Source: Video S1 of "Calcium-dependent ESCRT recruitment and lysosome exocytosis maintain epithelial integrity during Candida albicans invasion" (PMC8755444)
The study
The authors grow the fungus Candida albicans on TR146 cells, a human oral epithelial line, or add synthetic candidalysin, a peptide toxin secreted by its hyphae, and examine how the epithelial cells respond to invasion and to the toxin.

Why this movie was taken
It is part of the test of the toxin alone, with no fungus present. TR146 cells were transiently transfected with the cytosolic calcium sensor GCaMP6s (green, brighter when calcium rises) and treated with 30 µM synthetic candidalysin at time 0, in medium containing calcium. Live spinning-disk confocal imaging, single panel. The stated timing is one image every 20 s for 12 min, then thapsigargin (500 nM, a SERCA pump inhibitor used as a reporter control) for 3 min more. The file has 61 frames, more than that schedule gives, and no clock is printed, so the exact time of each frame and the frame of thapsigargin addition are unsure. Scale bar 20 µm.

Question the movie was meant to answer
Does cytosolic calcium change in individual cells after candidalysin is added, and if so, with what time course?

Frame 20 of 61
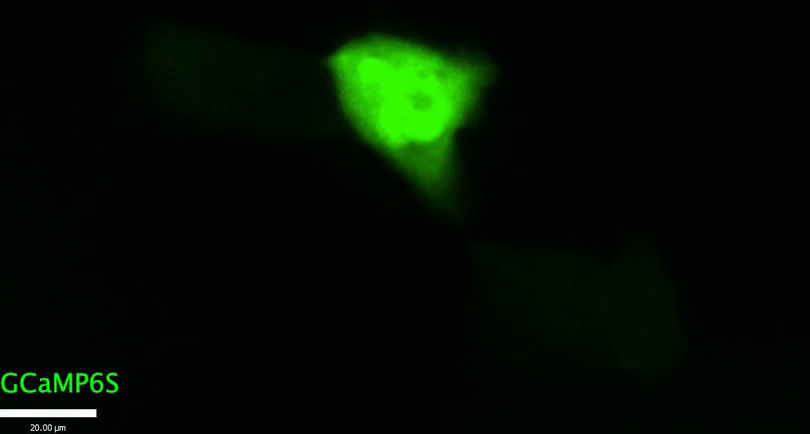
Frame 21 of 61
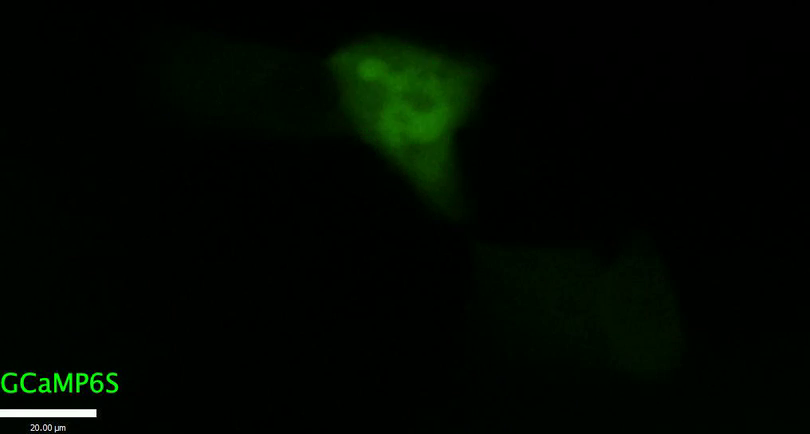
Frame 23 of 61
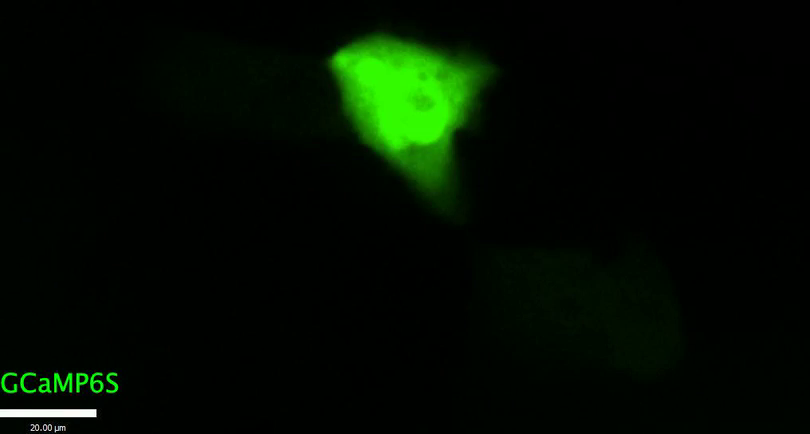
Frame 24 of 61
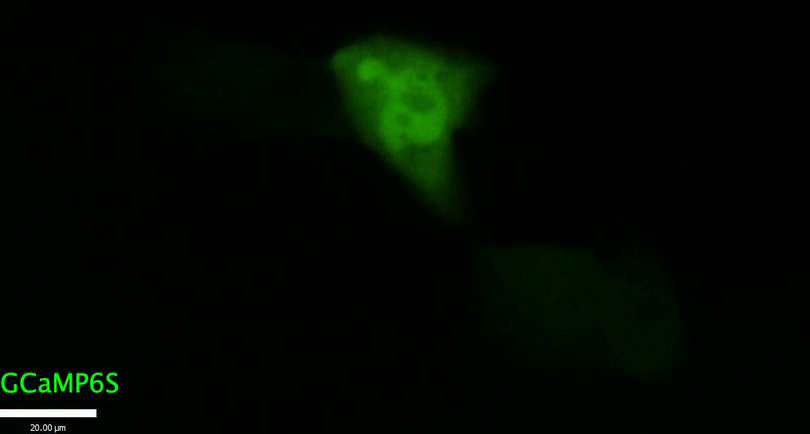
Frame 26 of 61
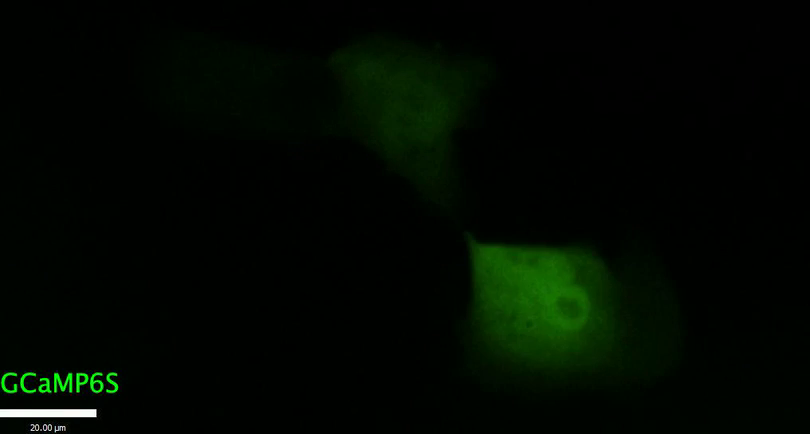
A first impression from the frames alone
One fixed end of the left neighbour brightens locally twice, then a third local rise recruits the whole cell into a plateau. Seen: GCaMP6s rises at the far end only at 19-20 and again at 28, fading each time. From about 30 it starts there again, spreads through the middle to the nuclear end, and the cell holds a plateau by 33. The far end faces away from the bright upper cell, so spilled light cannot explain it. Inference: a stable local weak point, either a candidalysin lesion patch that opens and reseals or a cluster of ER release channels, stays subthreshold until regenerative release or entry takes over. Repeated failure at one site before whole-cell failure would link local membrane damage to global calcium entry, and fits poorly with a uniform leak.

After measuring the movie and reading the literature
Toxin calcium rises can restart at one end
After the Candida toxin was added, calcium in one human mouth-lining cell rose three times from the same end, twice fading and then filling the cell, but of four cells measured in two movies only one other clearly favoured one side, and one of its three rises did not.

What is missing comes first. Nothing here tests the proposed cause. There is no toxin label, damage mark, thickness measure, channel block or fast imaging on these cells, and no control movie. In mmc3 the membrane dye on the favoured side barely changed as calcium rose (24.1 to 25.9), so it gives no support to a lesion there.

What is seen is clear in one cell. The far end of the left cell rises from 5.3 to 18.0 at frames 17-19 and is back to 6.8 at 21, while the middle goes only from 10.2 to 12.0. It rises again at 28, dips at 29, and rises at 30-31 to 18.2. Frame 32 is graded along the cell and 33 is about even. So 3 of 3 rises lead at the same end, though 28 and 30 might be one event. Quiet-frame noise, drift and spilled light do not explain them.

Some measurements weaken this. Event 28 is broad and small. The far edge moved out at 19-20, so movement may add to that event. The far end had dimmed earlier for an unknown reason. The controls drift downward, most at 28-30. Centres differ by about 6 um, so 'one end' is supported and 'one fixed site' is not.

Does it repeat? Four cells were measured in two movies. The left cell is clear. One mmc3 cell leads from one side in 2 of 3 rises; the rise at 46-47 does not. The lower cell gives weak support and the upper cell none. Other mmc3 cells were only viewed. This is not a rule for candidalysin-treated cells.

Why one end? Calcium entry through a toxin-damaged patch that closes and reopens is my leading inference, about 40%. It fits the need for outside calcium and focal toxin blebs in other cells. Local ER release (25%) and a thin end that exaggerates uniform entry (20%) remain serious rivals. Subthreshold, resealing and regenerative release are all untested. Thapsigargin probably came after the plateau began, but the frame is unknown.

The source figures I opened for this experiment, 3 and 6E, plot whole cells, and the passages I read name no start site. Several other figures were not opened. The nearest paper I opened shows streptolysin O calcium waves that stop before the cell body and resolve. What is left is a small new example with candidalysin and a direct calcium sensor.

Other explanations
ER release-channel cluster, possibly started by toxin entry: about 25%. Local release that recruits the cell is well known; the tens-of-seconds duration is long for puffs, but Shigella-evoked local responses last that long. Untested.
Thin end reporting a roughly uniform entry more strongly (surface to volume): about 20%. It would give the same end each time without a weak point. The moving edge at 19-20 fits it; no thickness measure exists.
Wave caught part-way, or several sites within the same end: about 10%. Explains frame 32 and the 6 um centroid spread; less good for two similar frames 19-20 and rises that die.
Movement, focus, noise or spilled light as the whole cause: about 5%. Checks speak against; edge movement at 19-20 keeps it open for that event.
Separate question: thapsigargin as cause of the plateau, about 10%. Frame of addition is unknown; 12 min at 15-20 s per frame gives about frames 37-49, after 33 (inference). It may prolong the plateau.

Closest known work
Nearest, opened: PMC3931818. Streptolysin O on neurites: a pore-induced calcium wave, read through annexin A1, stops before the cell body and annexin returns; local damage can push global calcium over threshold. Same: local toxin event that fails, and local against global. Different: another toxin, annexin readout, neurites or blebs. Left as new: a direct calcium-sensor example for candidalysin, with repeated starts at one end and then whole-cell filling, in one cell.
PMC8755444 (source, opened): whole-cell oscillations only in what I read.
PMC12847973 (passages opened): candidalysin and annexin movies at 1-3 s; whole-cell timing and fractions, no calcium start sites in those passages; its videos were not seen.
PMC4748038 (opened): Shigella local calcium responses lasting tens of seconds, then global ones, through IP3 receptors.
PMC6215193 (opened): review; toxin calcium oscillations from pore opening/closing, repair or channels.
PMC3131879 and PMC3124372: not available, so earlier reports there are not excluded.

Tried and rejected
Spill: rejected, upper cell peaks at 17 and 23 give no far-end rise. Drift: below 0.6 px. Repeated frames: none seen. Control boxes in checks labelled right cell lay on background because the supplied panels were cropped; redone in a check. Sharpness as a focus measure followed brightness and was dropped.
Upper cell as a further case: no consistent start site; only frame 16 leads at the tip (12.0 to 29.9, top 15.5 to 28.3), later flashes are brighter at the top.
Lower cell as a further case: leads left at 16 (1.85 against 1.06) and 25 (2.24 against 1.26), but at 24 left and middle are alike (1.45, 1.40), its left side also has higher fold during the flashes (14.8 against 6.2 at 17; 8.7 against 3.7 at 36), and the right side adjoins a neighbour. Weak support only.
My first draft called other cells flat and gave wrong frame labels for the lower cell; corrected here.

